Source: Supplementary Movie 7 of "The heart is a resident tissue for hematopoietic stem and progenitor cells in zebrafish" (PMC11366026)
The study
The authors ask whether the endocardium, the inner lining of the heart, produces or holds blood stem and progenitor cells in living zebrafish, and test the adhesion pair Integrin α4 (itga4, the receptor on blood stem and progenitor cells) and Vcam1 (vcam1b, its ligand on endothelial cells of their niches).

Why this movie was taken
It belongs to a set of control, itga4-/- and vcam1b-/- recordings used to check heart function in the mutants. It is a single-panel brightfield recording of the beating heart in a mutant embryo; there is no fluorescent marker or colour code. The file description says vcam1b-/-, but the numbering in the paper's text implies itga4-/-, so the genotype is uncertain. The matching control was filmed with a 20x objective. Age, frame rate and scale are not given for this movie, and no clock, scale bar or label is visible in the frames supplied.

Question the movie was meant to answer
How does the heart beat in an embryo lacking this adhesion gene, and do its contractions or valve function differ from those of a control?

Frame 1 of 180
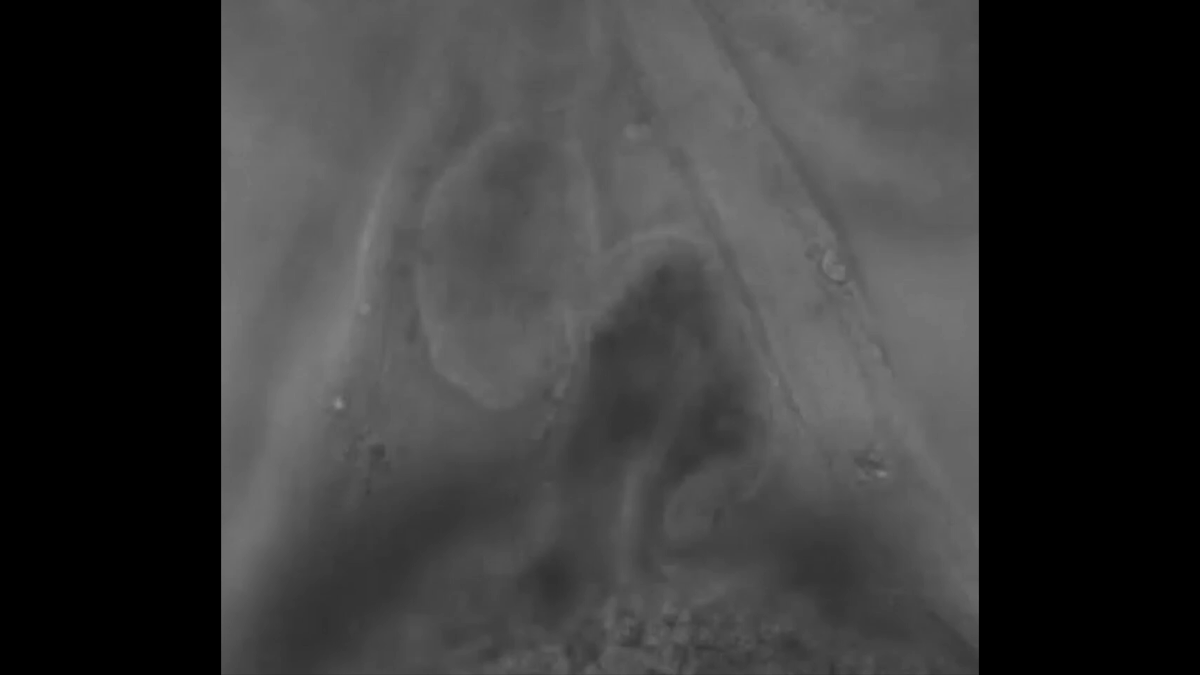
This is the two-chambered heart of a living zebrafish embryo, seen apparently from the ventral side with the granular yolk behind it. The paler oval chamber is probably the ventricle, and the darker chamber beside it, nearer the yolk, the atrium; haemoglobin-bearing red cells most likely supply that contrast. In a normal embryo, venous blood enters the atrium, whose myocardium contracts first and pushes it through the atrioventricular canal. The ventricle then contracts and ejects it toward the head through the outflow tract, while endocardial cushions or young leaflets limit backflow.

Itga4 on blood stem and progenitor cells binds Vcam1b on niche endothelium. The recording asks whether losing one partner also impairs pumping, because altered flow could by itself change how blood cells meet the endocardium. The uncertain genotype means any defect could not yet be assigned to one gene.

Both chambers have formed and lie side by side, so looping has occurred. The atrium looks broad and blood-filled, whereas the ventricle holds less dense contents. That would fit a heart shortly before atrial contraction, with a ventricle that has ejected much of its blood, but a single frame cannot establish the phase, rhythm or valve competence.

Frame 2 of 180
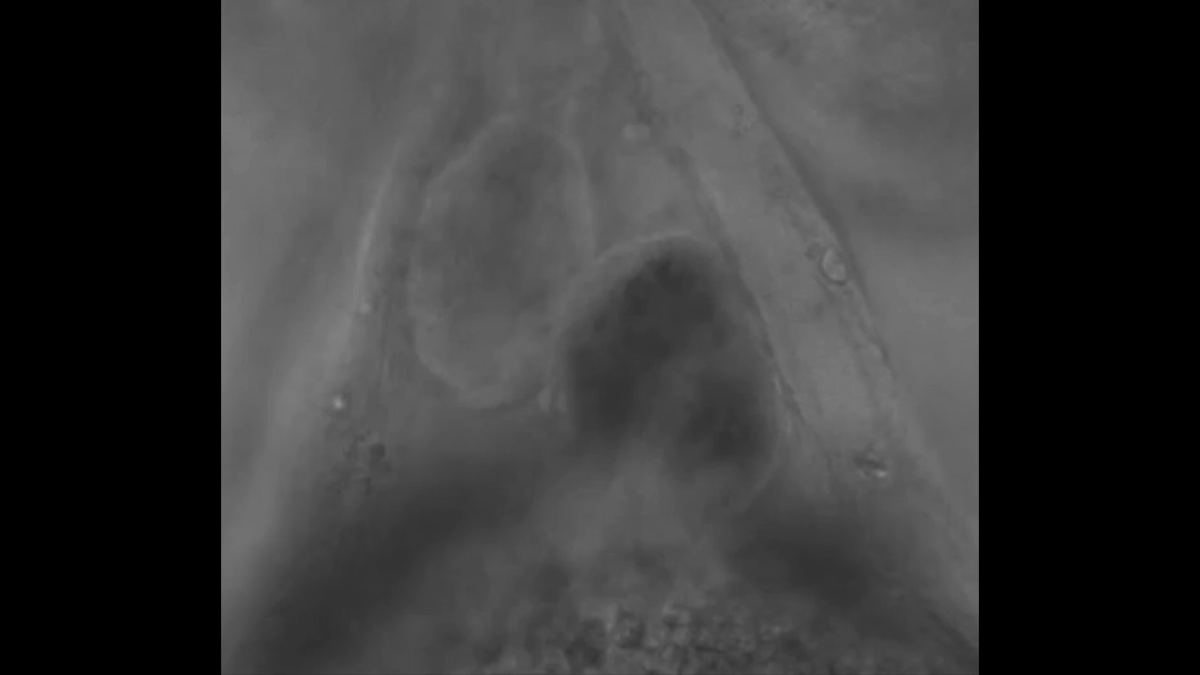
The atrium has reached peak filling and is probably starting to contract at its inflow end. Its body is broader and rounder, the area of dense blood about a fifth larger, bulging toward the ventricle and outward on both sides. The two red-cell streams that entered from the yolk side have disappeared, leaving a pale inflow region, and the folded wall beside them has smoothed out. Venous blood waiting at the inflow has therefore passed into the chamber and is not being replaced, as expected if the inflow end narrows first while the rest of the atrial wall is still stretched. A shift of the heart through focus could explain part of the paling, and entering cells cannot be followed between these two frames.

The ventricle hardly changes. Its contents stay pale, so no large transfer of red cells into it has begun even though the atrium is full. The atrium was still filling in the first frame. This mutant atrium can expand, but contraction strength and valve closure remain untested.

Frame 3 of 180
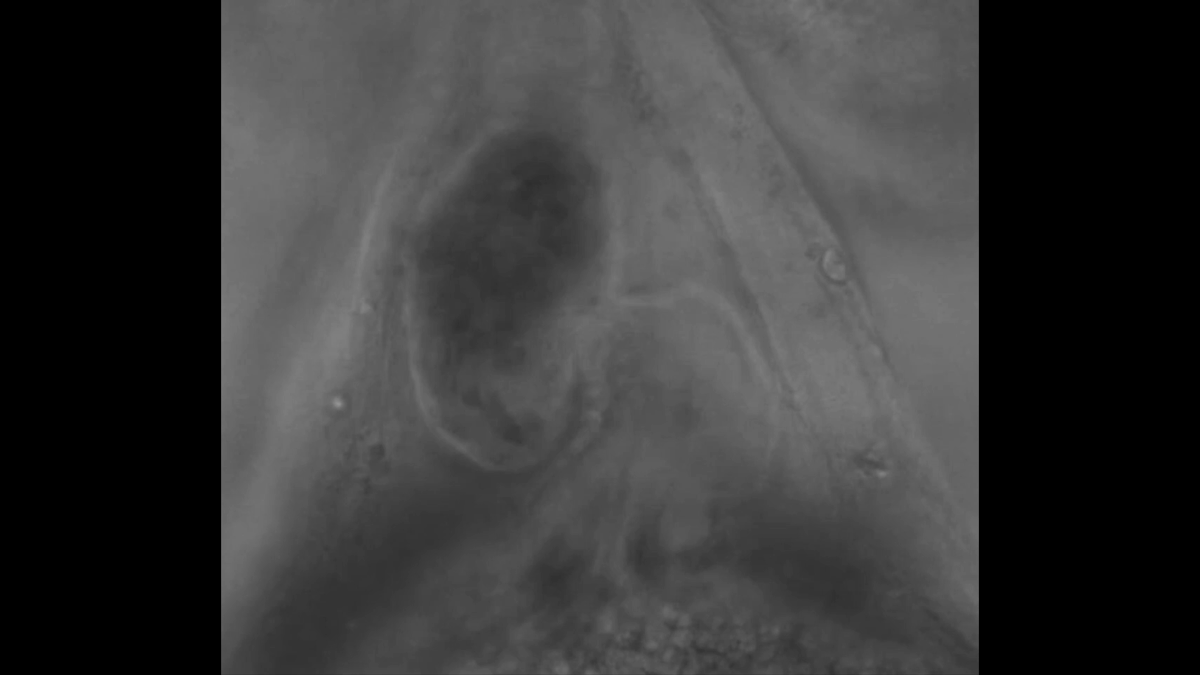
The atrium has contracted and the ventricle has filled, so the atrial beat drives blood forward in this mutant. The atrial wall has pulled in toward the yolk and its lumen has lost most of its dense red-cell contents. The ventricle, pale a frame ago, now holds a dark mass of blood and has lengthened toward the yolk. This reciprocal exchange supports the chamber identities I proposed. Shortening atrial myocytes probably raised pressure above that in the relaxed ventricle, pushing blood through the atrioventricular canal, although its passage fell between frames.

The ventricular myocardium stretches into a smooth, thin outline. Red cells crowd the end toward the head and thin out to small clusters at the opposite end, so the blood is unevenly distributed. Dark patches have appeared between atrium and yolk, perhaps blood waiting in the inflow tract or some pushed back into it. Atrioventricular valve closure can be judged only when the ventricle contracts.

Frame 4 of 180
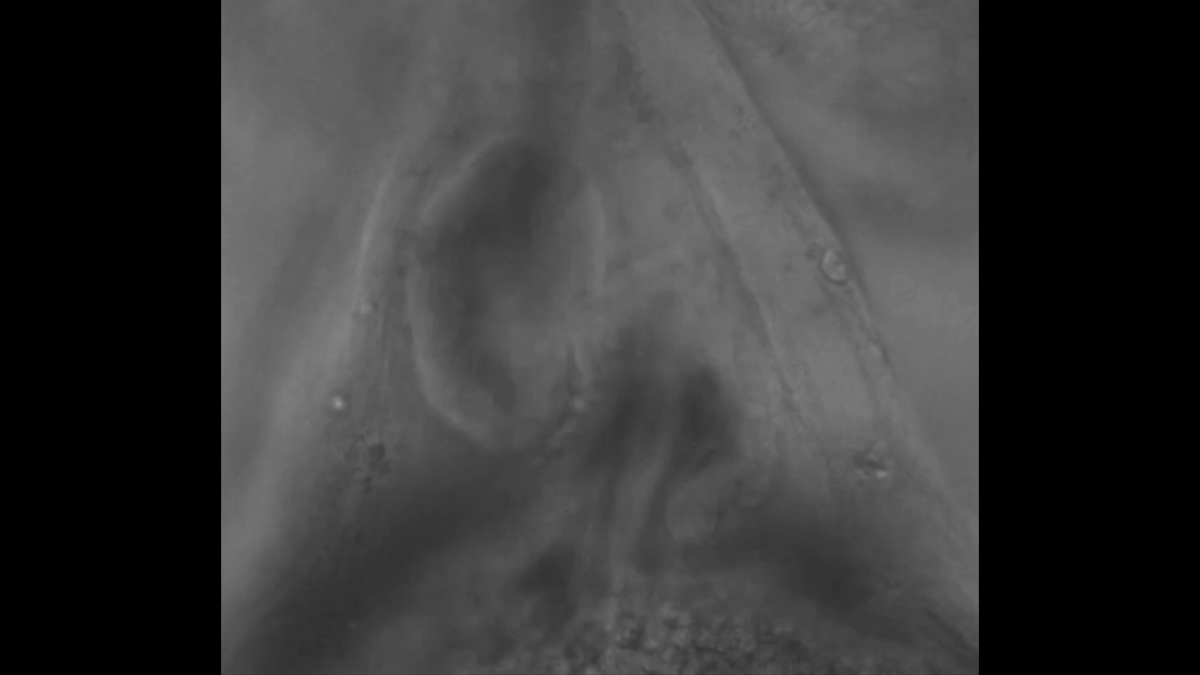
The ventricle is now ejecting. Its wall has pulled in, chiefly at the end nearest the yolk, and looks thicker, as expected when shortening myocytes bulge inward. The red-cell mass that filled it has thinned, and a dark column now runs from its head end toward the head. That column is probably blood in the outflow tract, so this mutant ventricle can drive blood forward. Red cells remain inside, so the chamber is either still mid-contraction or emptying incompletely.

The atrium has begun to refill as the ventricle contracts, the alternation expected of a conducted beat. Dense blood has advanced from the yolk side into the atrial region in two streams separated by a pale fold, supporting my idea that the earlier patches were blood waiting in the inflow tract. No dark jet crosses the pale zone between the chambers, so venous return explains the refilling better than gross regurgitation. A brief or cell-poor backflow could still be missed between frames.

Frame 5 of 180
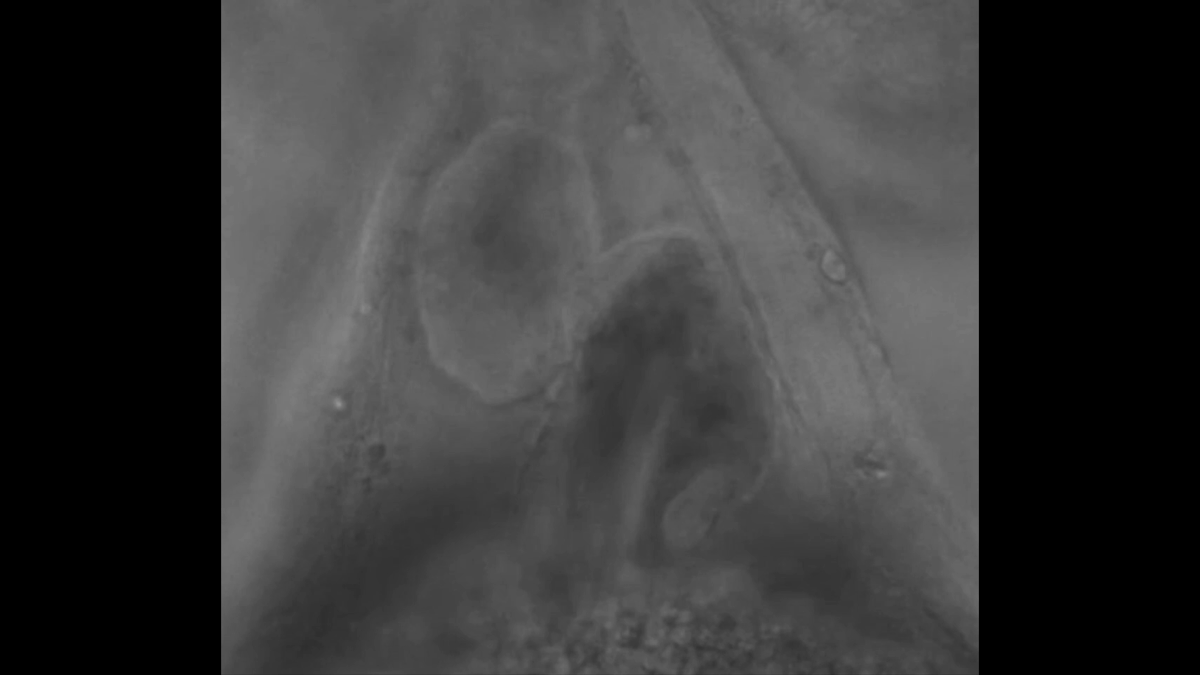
The ventricle has finished most of its ejection while the atrium refills, bringing this mutant heart back close to where the recording began. The ventricle is shorter, its yolk-side end drawn toward the head, and only a faint core of red cells remains inside a broad pale margin, which may be contracted myocardium around a narrowed lumen. The dark column at its head end has gone, so strong outflow has probably stopped. The residual cells suggest incomplete emptying, which is normal in many hearts and not in itself a defect.

The atrial myocardium has relaxed and stretched into a smooth arch against the ventricle. Dense blood fills the atrium, continuous with the inflow side near the yolk, so venous return remains the likeliest source; the ventricle's shortening may also help draw blood in. A pale boundary still separates the two blood pools with no dark stream crossing it, which argues against gross regurgitation, although no valve leaflets are resolved.

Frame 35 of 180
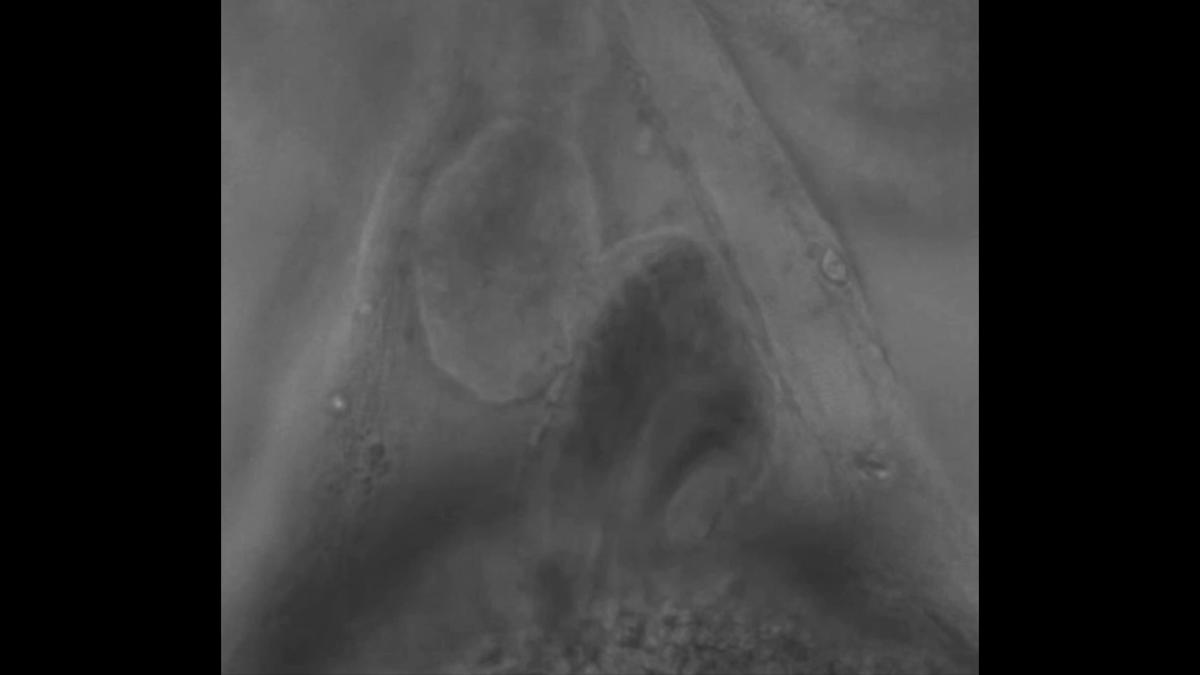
This mutant heart keeps beating in the same order, with no sign of weakening over this interval. In the latest beat, red cells leave the inflow end of the atrium first and crowd toward the ventricle, which is already filling. That fits a contraction wave starting near the sinus venosus, where the zebrafish pacemaker is known to lie. The atrium then empties, the ventricle holds the dense blood, and the ventricle ejects as the atrium refills.

The heart is now again late in ejection or just after it, and the ventricle has shortened to nearly the same outline as before. Its residual core of red cells is fainter, so the incomplete emptying I noted is not a fixed feature; a slightly different phase could explain it. Blood curves around a pale lobe at the atrial inflow, probably folded wall. A pale boundary still separates the chambers, again giving no sign of gross regurgitation, though small leaks and the comparison with a control remain unresolved.

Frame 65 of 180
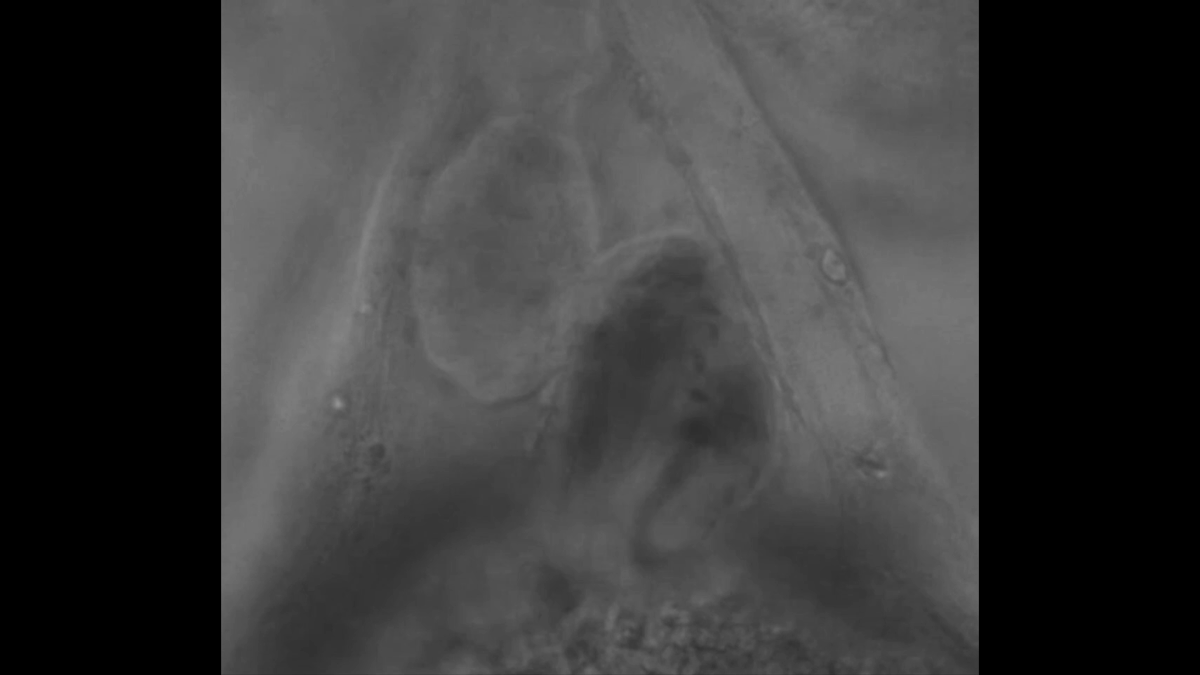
The mutant heart has sustained its pumping through eight more beats. Atrium and ventricle still contract one for one, without a dropped beat, as expected if the impulse is conducted reliably across the atrioventricular canal. In the latest beat the atrium draws away from its inflow as it squeezes, red cells crowd the ventricle's head end before the chamber fills further, and most of that dense blood is gone one frame later.

The ventricle has now finished ejecting: no dark column remains in the outflow tract, and the chamber rests with nearly its earlier outline and pale contents, giving no sign of progressive dilation or retained blood. The atrium is well advanced in refilling, with dense blood to its rounded tip and looser cells beside the pale inflow fold. No dark stream crossed between the chambers as the ventricle emptied, again arguing against gross regurgitation. There are only about four frames per beat, but they fall at shifting points of the cycle, so a strong leak repeated in every beat should have appeared by now; a faint, cell-poor or occasional one could still escape.

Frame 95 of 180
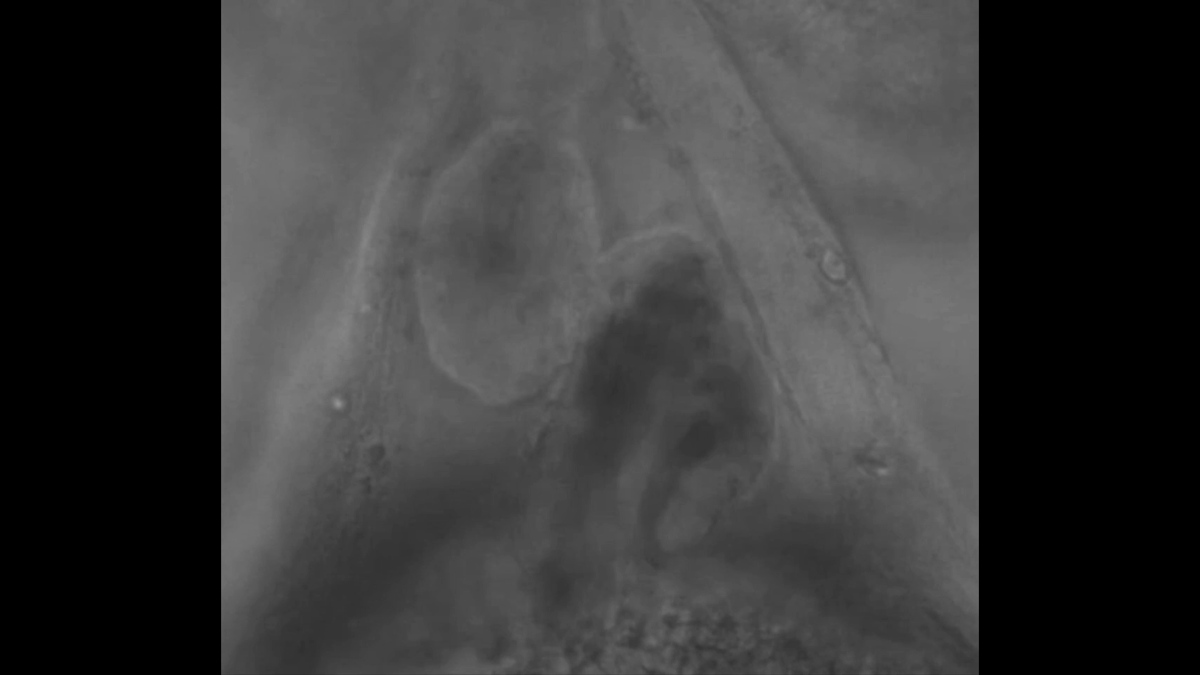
The mutant heart is keeping a steady rhythm, with no sign of fatigue or dilation. This frame and the ones I described at equal intervals before it all catch the heart just after ejection, with the ventricle emptied and the atrium refilling. That fits a nearly constant beat interval of about 3.7 frames, or eight beats each time. An irregular or intermittently blocked rhythm would probably have scattered those phases.

In the latest beat the atrium squeezes once, the ventricle fills once, and its dense blood thins as the atrium refills, again without a visible dark jet between the chambers. The red-cell core left in the ventricle is denser than at frame 65, but a beat caught slightly earlier in its cycle would explain that, since the atrium also looks a little less full, and the ventricular outline is almost unchanged. Blood therefore does not appear to be accumulating. Small valve leaks, and any difference from a control, still cannot be judged.

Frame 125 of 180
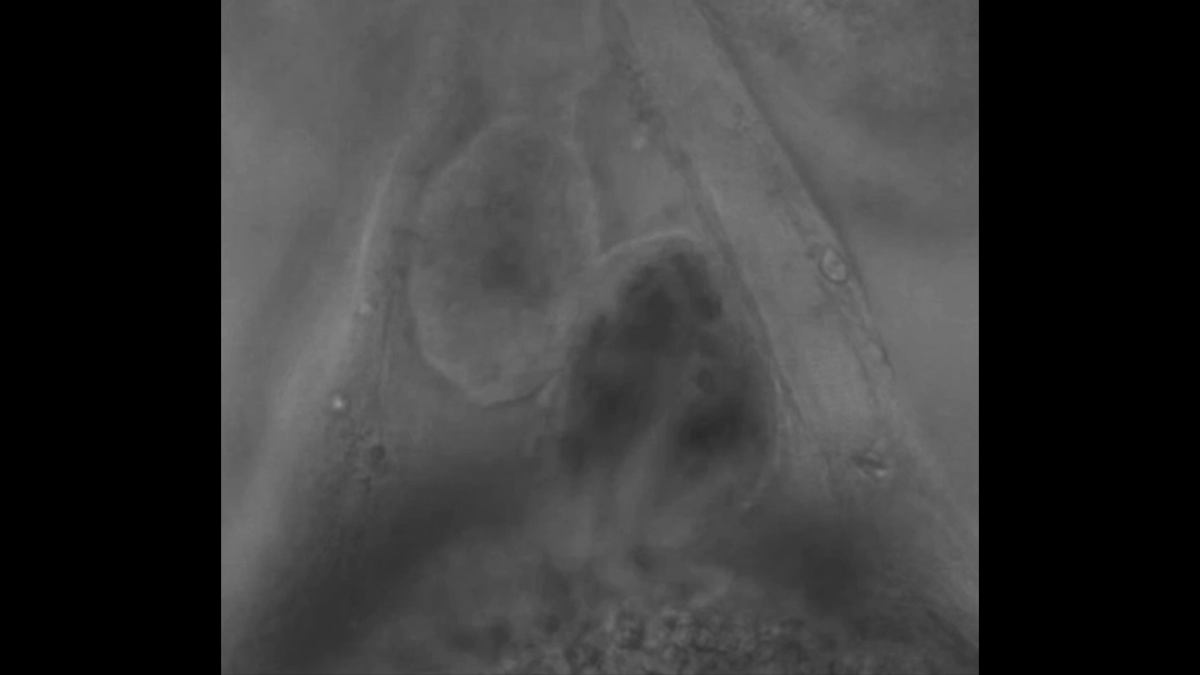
The mutant heart is still beating steadily, caught here slightly later in its cycle than at frame 95. The atrium has filled further: its dense blood now reaches farther along both sides, while the streams from the yolk side are thinning and the pale inflow fold is less distinct, so filling is almost complete. The ventricle has already emptied and rests at the same width as before, keeping only a small core of red cells. In this embryo, red cells therefore enter the ventricle mainly with the atrial squeeze and not by passive inflow: the ventricle stays pale while the atrium fills, and in the latest beat dense blood appears in it only as the atrium contracts. Plasma carrying few cells could still enter earlier unseen.

After four frames the heart has gone slightly past one full cycle, and the thirty-frame interval again holds about eight beats.

No retained blood or progressive dilation appears, and no dark stream returns to the atrium during ejection. Pumping looks sustained, although faint leakage and any difference from control remain untested.

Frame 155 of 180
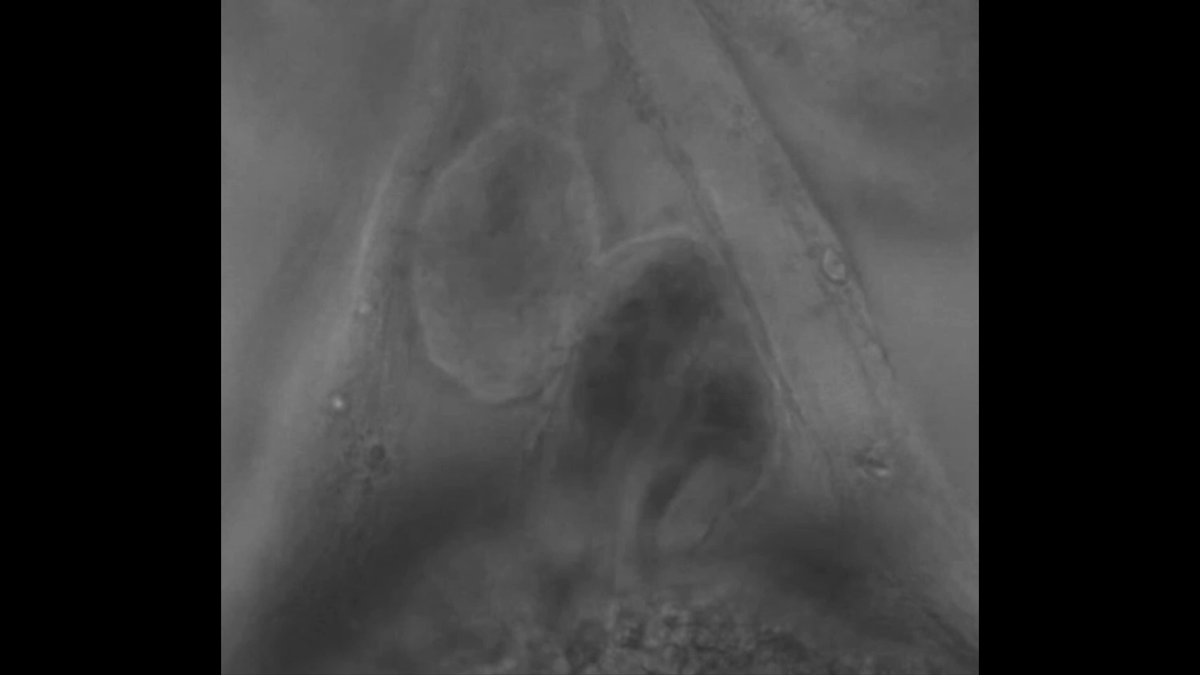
The mutant heart is still pumping steadily, caught slightly earlier in its cycle than at frame 125. Red cells run into the atrium past the pale inflow fold and the chamber is a little less full, while a faint core of cells lingers toward the ventricle's head end, probably the last of the blood that was not ejected. The ventricular outline is almost unchanged, so these differences reflect phase rather than failing contraction.

In the latest beat, atrial filling is the slow step. The atrium empties and the ventricle ejects most of its blood in about one frame each, whereas refilling takes two or more. That fits a low-pressure venous return feeding a chamber emptied by brisk, coordinated myocyte shortening.

The interval again holds about eight beats; the small step back in phase, about a tenth of a cycle or less, needs only slight variation in beat length.

A pale strip, possibly cushion tissue, lies at the junction during ejection, with no dark stream crossing it; faint or occasional leaks remain untested.

